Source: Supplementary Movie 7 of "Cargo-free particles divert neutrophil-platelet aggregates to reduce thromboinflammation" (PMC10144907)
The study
The authors inject drug-free polymer particles into the blood of mice with systemic inflammation, caused by intraperitoneal bacterial lipopolysaccharide (LPS), and film mesenteric vessels in the living, anaesthetised animal to test what the particles do to neutrophils and platelets at the vessel wall.

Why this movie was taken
It is part of a neutrophil-depletion test. A female C57BL/6 mouse, 3-4 weeks old, was depleted of neutrophils with anti-Ly6G antibody, then given LPS together with untargeted (isotype-antibody-coated) 2 µm polystyrene particles, and filmed about 3 h later. Blue: Ly6G+ neutrophils (Brilliant Violet 421). Red: platelets (anti-GP1b DyLight 649), also labelled in circulating blood. Green: particles (FITC). Channels are merged, apparently with brightfield; single panel. The paper imaged vessels about 150 µm wide and counted only cells and particles inside the vessel; those that did not move throughout the video counted as firmly adherent. 60 frames; printed clock 0 to 47.4 s, about 0.8 s per frame (the methods state 100 ms). Scale bar 10 µm.

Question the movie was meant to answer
In a neutrophil-depleted, LPS-treated mouse given particles, how do neutrophils, platelets and particles behave in the vessel, and do any stay attached to the wall?

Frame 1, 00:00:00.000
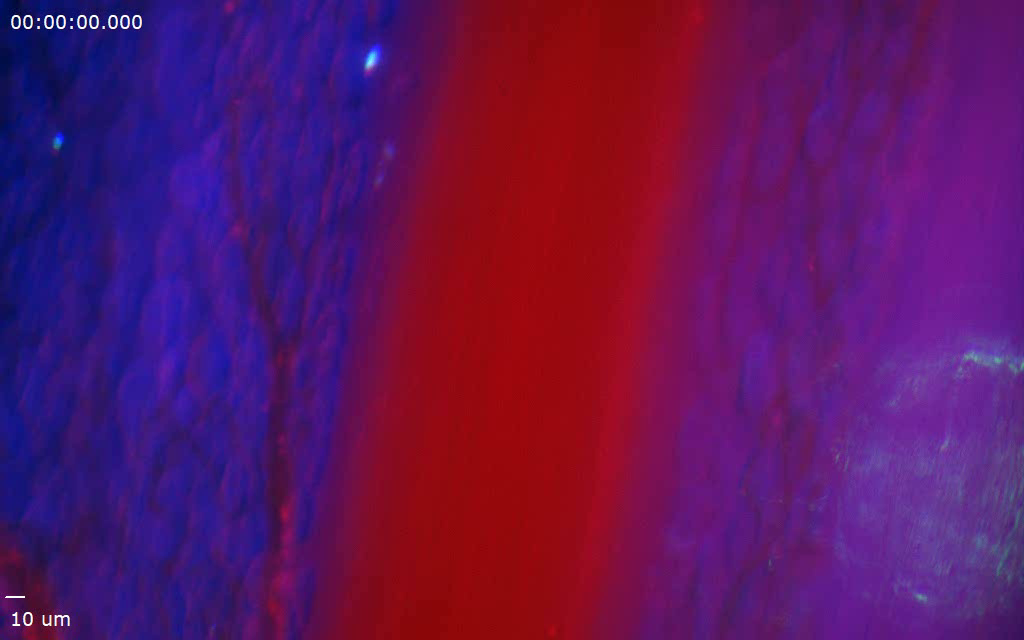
A mesenteric vessel carries blood between the gut and the rest of the circulation, with a single layer of endothelium separating blood from tissue. LPS normally activates that endothelium through TLR4 and cytokines: selectins and integrin ligands appear, neutrophils roll and then arrest, and platelets can attach to the wall or to the arrested neutrophils. Here neutrophils have been depleted, so the movie asks whether platelets and untargeted particles still hold to an inflamed wall without them.

At the start, the large vessel, roughly 130 µm across, is filled with GP1b signal that is nearly even, as expected if labelled platelets are streaming too fast to resolve, with out-of-focus platelets and possibly free antibody adding to it. No discrete Ly6G+ cell or particle stands out in the lumen. This fits depletion, although depleting anti-Ly6G can also mask the epitope from the detection antibody. Small GP1b-bright spots at the vessel margin could be wall-attached platelets; one frame cannot show whether they stay. A thin branching vessel alongside, probably a capillary or small venule, holds patchy GP1b signal, suggesting platelets in slower flow or lodged there. The two compact spots bright in both the Ly6G and FITC channels lie outside the large vessel; they may be neutrophils with particles or autofluorescent cells, and would not count as intravascular adhesion.

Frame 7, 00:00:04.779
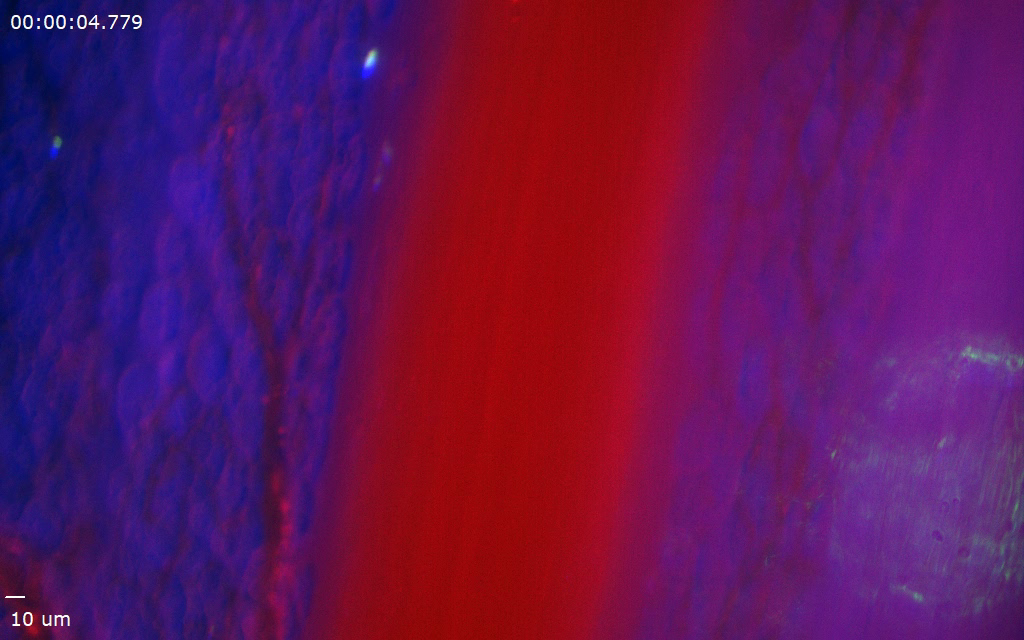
Blood keeps flowing through the large vessel, and nothing visibly settles on its wall. The GP1b-bright spots at its margin at the start are gone within a frame, so they were probably platelets carried past, not attached ones as I had allowed. The lumen otherwise stays evenly GP1b-positive. At typical venular speeds of a millimetre or more per second, a platelet would cross this field between exposures and be caught once at most.

In the small branching vessel, the GP1b spots rearrange from frame to frame, so most of its platelets are probably moving, though identities and direction cannot be followed at this interval. Its lower trunk is repeatedly bright, which could mean a few slowed or lodged platelets, or simply steady traffic.

No discrete Ly6G+ cell or particle appears in the large lumen. The two Ly6G/FITC-bright spots outside it stay in place, but five seconds of flow is too short to exclude rare adhesion.

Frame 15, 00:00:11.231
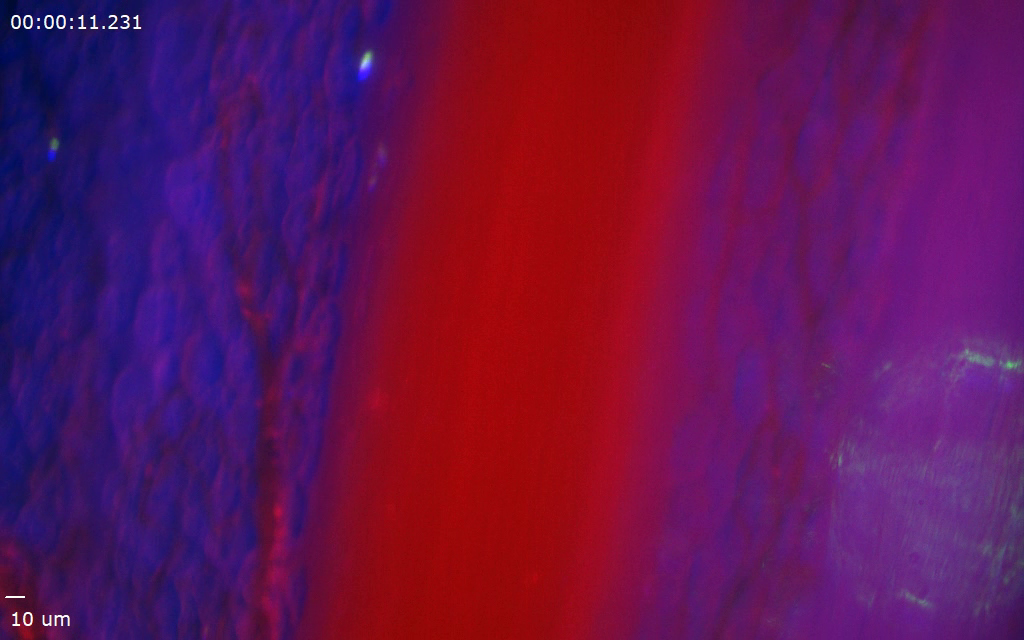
A platelet, or a small clump of platelets, has probably arrested on the endothelium of the large vessel, while others have probably begun to roll. A blurred GP1b spot, unseen at 4.8 s, appears just inside the margin nearest the branching vessel by 5.6 s and stays within about 3 µm of its place to 11.2 s. A sharper spot further inside the lumen enters at 8.0 s and advances about 20 µm along the vessel by 11.2 s, near 6 µm/s, far slower than free venular flow. A third, blurred, moves the same way along the margin at about 5 µm/s from 6.4 s, though it is hard to see at 9.6-10.4 s.

None carries visible Ly6G or FITC signal, so nothing shows these platelets resting on a labelled neutrophil or particle. In inflamed venules, platelets can bind endothelium directly, for example GP1b to von Willebrand factor or P-selectin; which bond acts here is unknown. Being out of focus, the arrested spot could also lie just outside the wall, and six seconds does not meet the whole-movie criterion for firm adhesion.

In the branching vessel's lower trunk, a few GP1b spots stay in place while others change around them, now favouring some lodged platelets over traffic alone.

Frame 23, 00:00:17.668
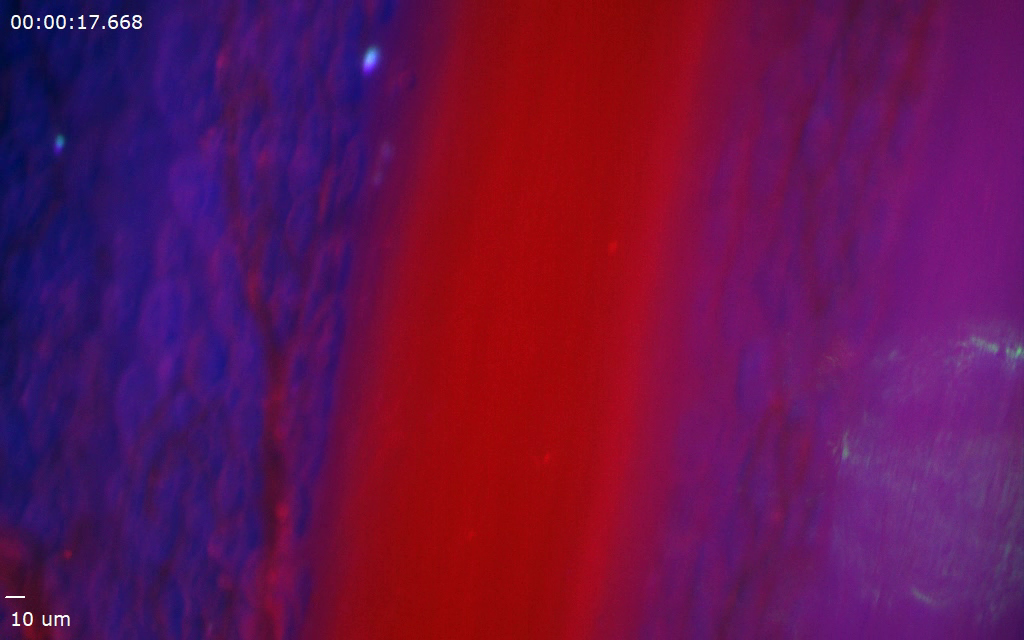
A platelet, or small platelet-bearing cluster, is probably rolling along the endothelium of the large vessel, on reversible bonds rather than by firm adhesion. The GP1b spot that entered at 8.0 s is present in every frame and moves one way, toward the end where the small neighbour splits into branches. It covers about 60 µm from 11.2 to 17.7 s, averaging 9 µm/s, but unevenly: it steps about 20 µm by 12.0 s, then moves only 3-4 µm by 13.6 s. Freely carried platelets do not pause like this.

The platelet, or clump, that seemed to have arrested near the margin has let go or left the focal plane: its blurred spot is gone by 12.0 s. It was therefore at most a tether of about six seconds. Short-lived bonds such as GP1b to von Willebrand factor or P-selectin could give both behaviours, though none is tested here. Other luminal platelets, two of them at 17.7 s, appear only once each and are probably passing.

No Ly6G+ cell or particle arrests. In the two extravascular objects, the Ly6G and FITC signals alternately separate and overlap, probably from tissue motion between channel exposures, which favours one source for both signals.

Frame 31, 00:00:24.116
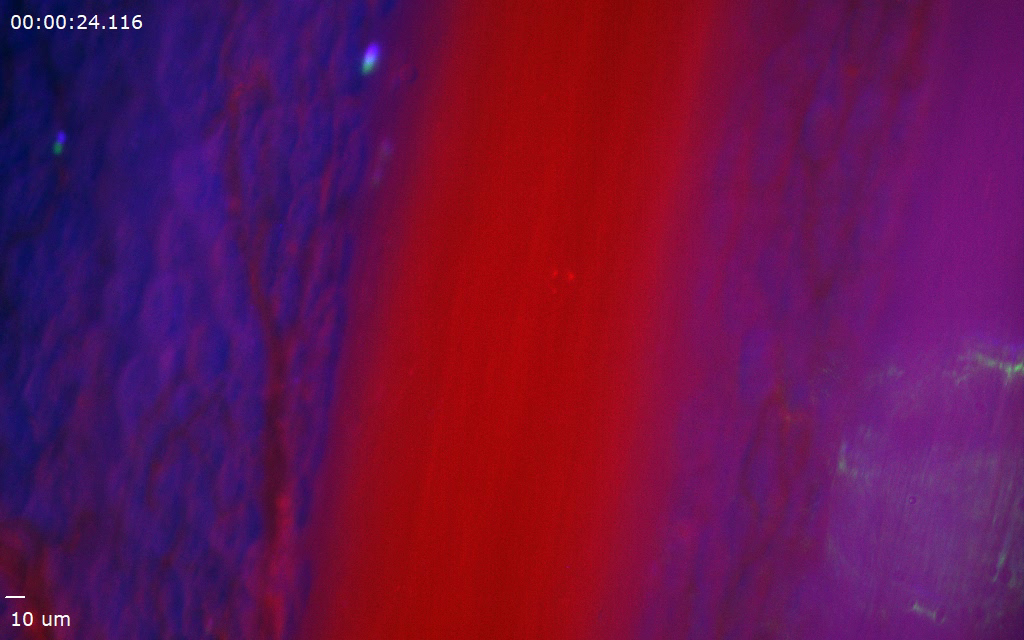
The platelet, or small platelet-bearing cluster, probably keeps rolling along the endothelium of the large vessel. Its GP1b spot advances in the same direction in every frame from 17.7 to 24.1 s, covering roughly 90 µm at about 14 µm/s, faster than before but still far slower than free venular flow, so brief bonds to the wall probably form and break as flow pushes it on.

From about 21.7 s the signal resolves into two spots 7-8 µm apart, with a fainter third at 24.1 s. The pair keeps its spacing while its orientation changes, and at 23.3 s both spots smear side by side, so they probably move as one body. That spacing suits platelets on the surface of an unlabelled leukocyte, such as a monocyte or a neutrophil whose Ly6G is masked; a few platelets held together could look alike, and the movie cannot settle it.

Other luminal platelets appear only briefly. In the branching vessel a short row of platelets fills the upper bend at 20.9 s and has gone by 21.7 s, so those branches remain perfused. Still no Ly6G+ cell or particle arrests in the large lumen.

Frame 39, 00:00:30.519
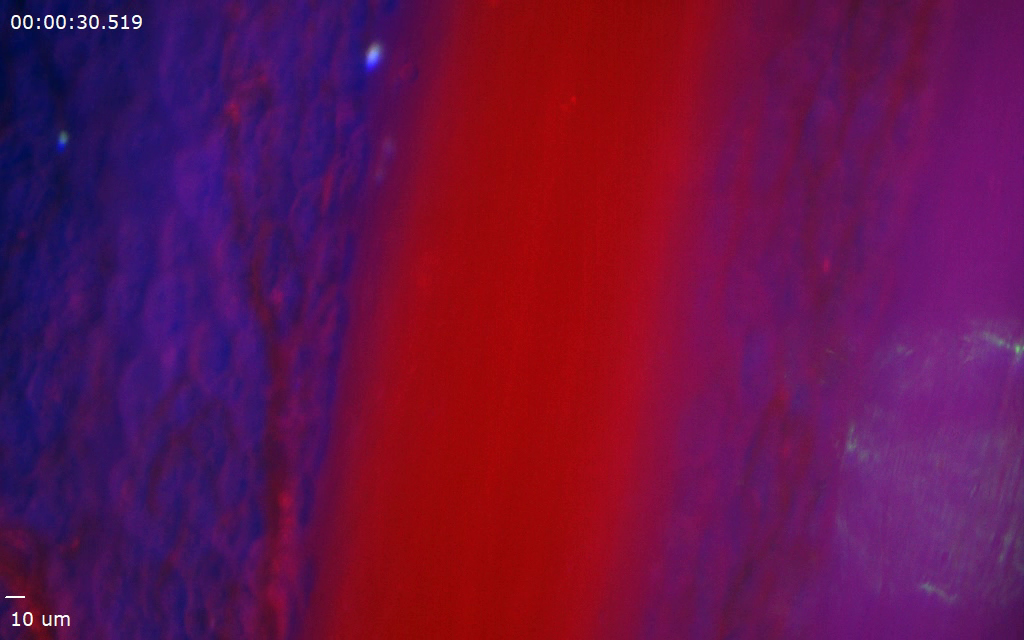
The same platelet, or small platelet-bearing cluster, probably keeps rolling along the endothelium of the large vessel in a stop-and-go manner, and a second has joined it. The first GP1b spot covers about 90 µm further in the same direction by 30.5 s, averaging about 14 µm/s. It advances near 20 µm/s until 27.3 s, moves only about 5 µm by 28.1 s, is drawn out along its path over about 20 µm at 28.9 s as if released during the exposure, and nearly halts from 29.7 to 30.5 s. Such pauses and jumps suit a few bonds that hold briefly before flow breaks them.

A second, fainter GP1b spot, nearer the wall away from the branching vessel, moves the same way from 24.9 s. It covers about 45 µm by 29.7 s, near 9-10 µm/s, so slow rolling is not peculiar to one cell. It is not drawn out at 28.9 s, so tissue motion does not explain the first one's jump. Neither shows a discrete Ly6G or FITC signal, so no labelled neutrophil or particle is seen carrying them.

In the branching vessel, platelets change position in the upper arms while the lower trunk stays patchily bright, so flow continues past any lodged platelets. No neutrophil, platelet or particle arrests firmly in the large vessel.

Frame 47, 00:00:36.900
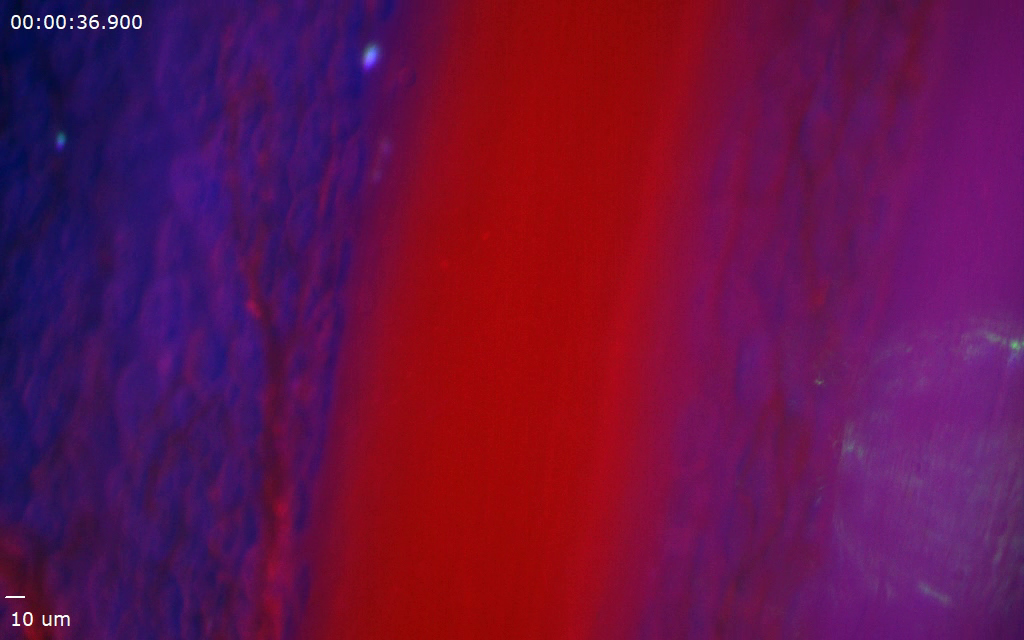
The first rolling platelet, or platelet-bearing cluster, probably stays on reversible bonds until it is carried out of view, while two others roll behind it. Its GP1b spot advances another 40 µm or so by 34.5 s, averaging about 10 µm/s: it all but stops between 32.9 and 33.7 s, jumps 12-15 µm, and then leaves the field. It has been visible for 26 s and about 300 µm without maturing into firm adhesion.

The second roller, nearer the far wall, covers about 50 µm from 31.3 to 36.9 s at about 9 µm/s, fading in some frames. A third, blurrier GP1b spot nearer the branching vessel probably creeps about 20 µm the same way from 29.7 to 32.9 s, near 6 µm/s, then is lost after 33.7 s. These similar slow speeds suggest that wall bonds, not chance, slow them. The two small luminal spots at 36.9 s cannot yet be called slowed.

In the branching vessel's lower trunk, a few GP1b spots keep their places, while a string of platelets lights the upper trunk at 36.1 s and is gone at 36.9 s, consistent with lodged platelets in a perfused vessel. No particle or Ly6G+ cell arrests within the large vessel.

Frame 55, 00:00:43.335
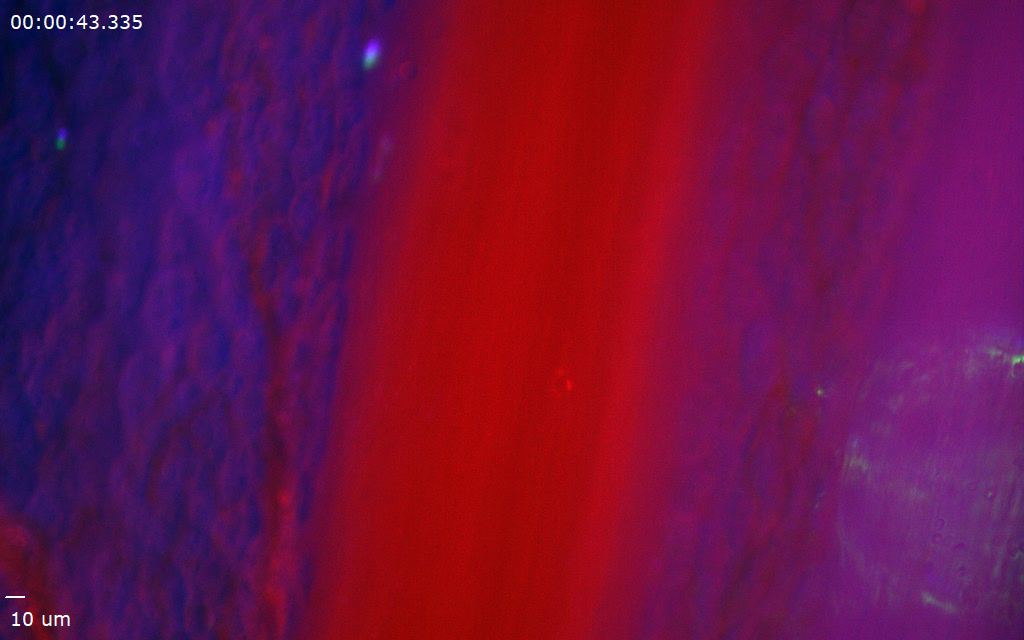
Another platelet-bearing object, possibly a leukocyte carrying platelets, is probably rolling along the endothelium of the large vessel. Its GP1b signal appears by 39.3 s, blurs with the focus at 40-41 s, and by 43.3 s has moved about 45 µm the same way as the earlier rollers, averaging about 11 µm/s. It nearly stops between 41.7 and 42.5 s, then jumps 12-19 µm. At 43.3 s two GP1b spots about 8 µm apart sit on the edge of a ring roughly 10 µm across, much as platelets on an unlabelled leukocyte would, perhaps a monocyte or a neutrophil with masked Ly6G. The ring is clear in one frame only, so this remains a guess.

The roller near the far wall is last faintly seen at 37.7 s. The two luminal spots at 36.9 s do not hold their places, so they had not arrested. Defocus around 40-41 s could hide brief contacts.

In the branching vessel, a platelet spot may travel about 40 µm from near the branch point down the trunk by 37.7 s. If it is one platelet, the branches drain into the trunk, as in a venule. The lower trunk stays patchily bright, and no Ly6G+ cell or particle arrests in the large vessel.

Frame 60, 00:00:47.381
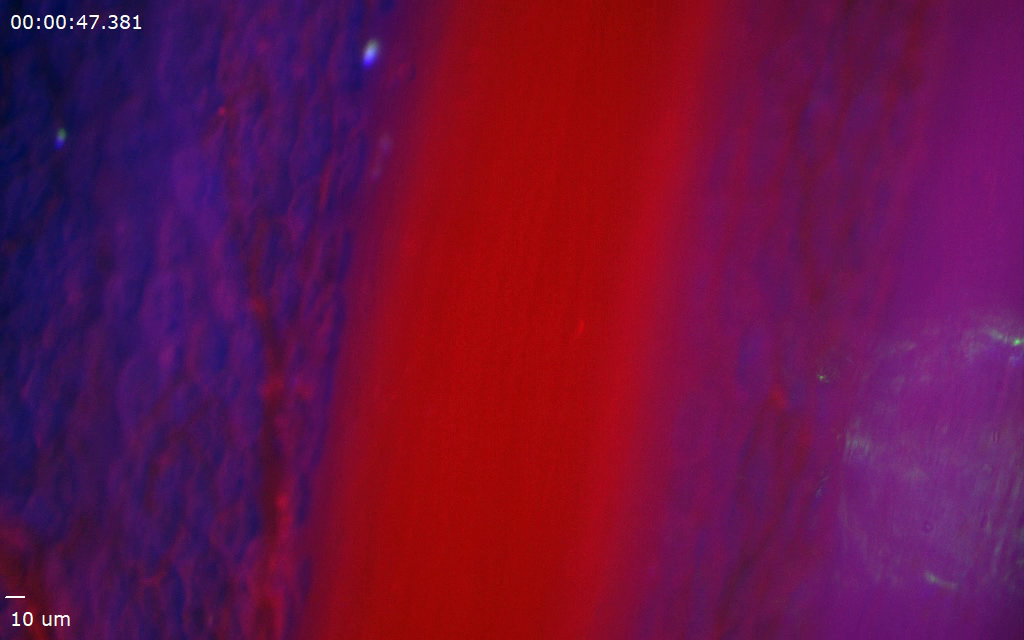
The last roller, a platelet or platelet-bearing cell, probably keeps rolling along the endothelium of the large vessel to the end of the movie. Its GP1b spot advances another 25-30 µm in the same direction, averaging about 7 µm/s against about 11 before, so wall bonds may be lasting longer, though tissue shifts blur single steps. The full ring does not recur, but a faint dark patch lies beside the spot on one side from 44.1 s on. An unlabelled cell displacing the labelled blood could cause it, so the leukocyte-carrier idea stays open.

In the branching vessel, a platelet in an upper branch probably creeps toward the trunk, and another GP1b spot may move about 16 µm toward the trunk in the last step. Both fit drainage from branches into trunk. Several lower-trunk spots have held their places throughout, consistent with lodged platelets.

Over 47 s, the large vessel shows passing or slowly rolling platelets but no firmly adherent platelet, particle or Ly6G+ cell. In this study's movie of a non-depleted LPS mouse given untargeted particles, about ten Ly6G+ cells stay attached and several hold platelets. The contrast fits a need for neutrophils in firm capture, but it compares single movies, and masked neutrophils remain possible.

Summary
In vessels inflamed by LPS, endothelium normally displays selectins and integrin ligands that slow neutrophils and platelets, and arrested neutrophils can hold further platelets. In this neutrophil-depleted mouse, platelets kept streaming through the large mesenteric vessel, mostly too fast to resolve. One GP1b spot held near the wall from 5.6 to 11.2 s and was gone by 12.0 s, so at most it was a brief tether. From 8.0 to 34.5 s a platelet, or small platelet-bearing cluster, probably rolled along the endothelium across the whole field. It covered about 300 µm at about 11 µm/s on average, with pauses and jumps as expected if a few wall bonds form and break under flow. A second probable roller, nearer the far wall, moved the same way from 24.9 to about 37 s at 9-10 µm/s. A third, from 39.3 s to the end, slowed from about 11 to 7 µm/s, and blurred spots crept along the near margin at about 5-6 µm/s. In the small branching vessel alongside, platelets changed position around several spots that stayed in the lower trunk, so platelets had probably lodged in a perfused vessel.

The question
The movie answers partly. In the large vessel, no Ly6G+ cell or particle was seen in the lumen, and no platelet stayed attached throughout; compare 0, 11.2, 24.1, 36.9 and 47.4 s. Platelets passed, tethered briefly (5.6-11.2 s) or probably rolled (8.0-34.5, 24.9-37 and 39.3-47.4 s). The Ly6G/FITC-bright objects lie outside this vessel and do not count. The lodged platelets are in the small neighbour, not the large vessel. Defocus, bright luminal GP1b signal and the 0.8 s interval could hide adherent or fast cells and particles. Masked Ly6G could hide neutrophils, as anti-Ly6G left on the cell blocks the detection antibody [PMC7265525]. In this study's movie of a non-depleted LPS mouse given untargeted particles, about ten Ly6G+ cells stay attached, several with platelets on them. The contrast fits depletion as the cause, though single movies cannot prove it.

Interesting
Platelets probably roll with pauses although no Ly6G+ cell is seen beside them, and the study's depleted movie without particles shows similar slow GP1b spots, so particles are not needed. Pairs of spots 7-8 µm apart (21.7-24.1 s) and a ring about 10 µm across (43.3 s) suggest that an unlabelled leukocyte carries some of them. Endothelial P-selectin or von Willebrand factor could also hold platelets directly. I am fairly sure of rolling, unsure of the carrier and the bond. Blocking each ligand, and adding CD45 and intracellular Ly6G staining, would separate these.

Platelets seem to stay in the small vessel's trunk while none does in the large vessel. Slower flow, narrowness or local endothelial activation could explain it. I am fairly sure the spots stay, less sure they are adherent. Velocity measurements with endothelial and fibrin labels, with and without LPS, would test this.

Two extravascular objects keep paired Ly6G-channel and FITC signals throughout. They could be autofluorescent macrophages, or tissue neutrophils or phagocytes holding particles. I am sure they persist, unsure what they are. Imaging mice without antibody or particles, then staining the tissue for F4/80 and neutrophil markers, would identify them.

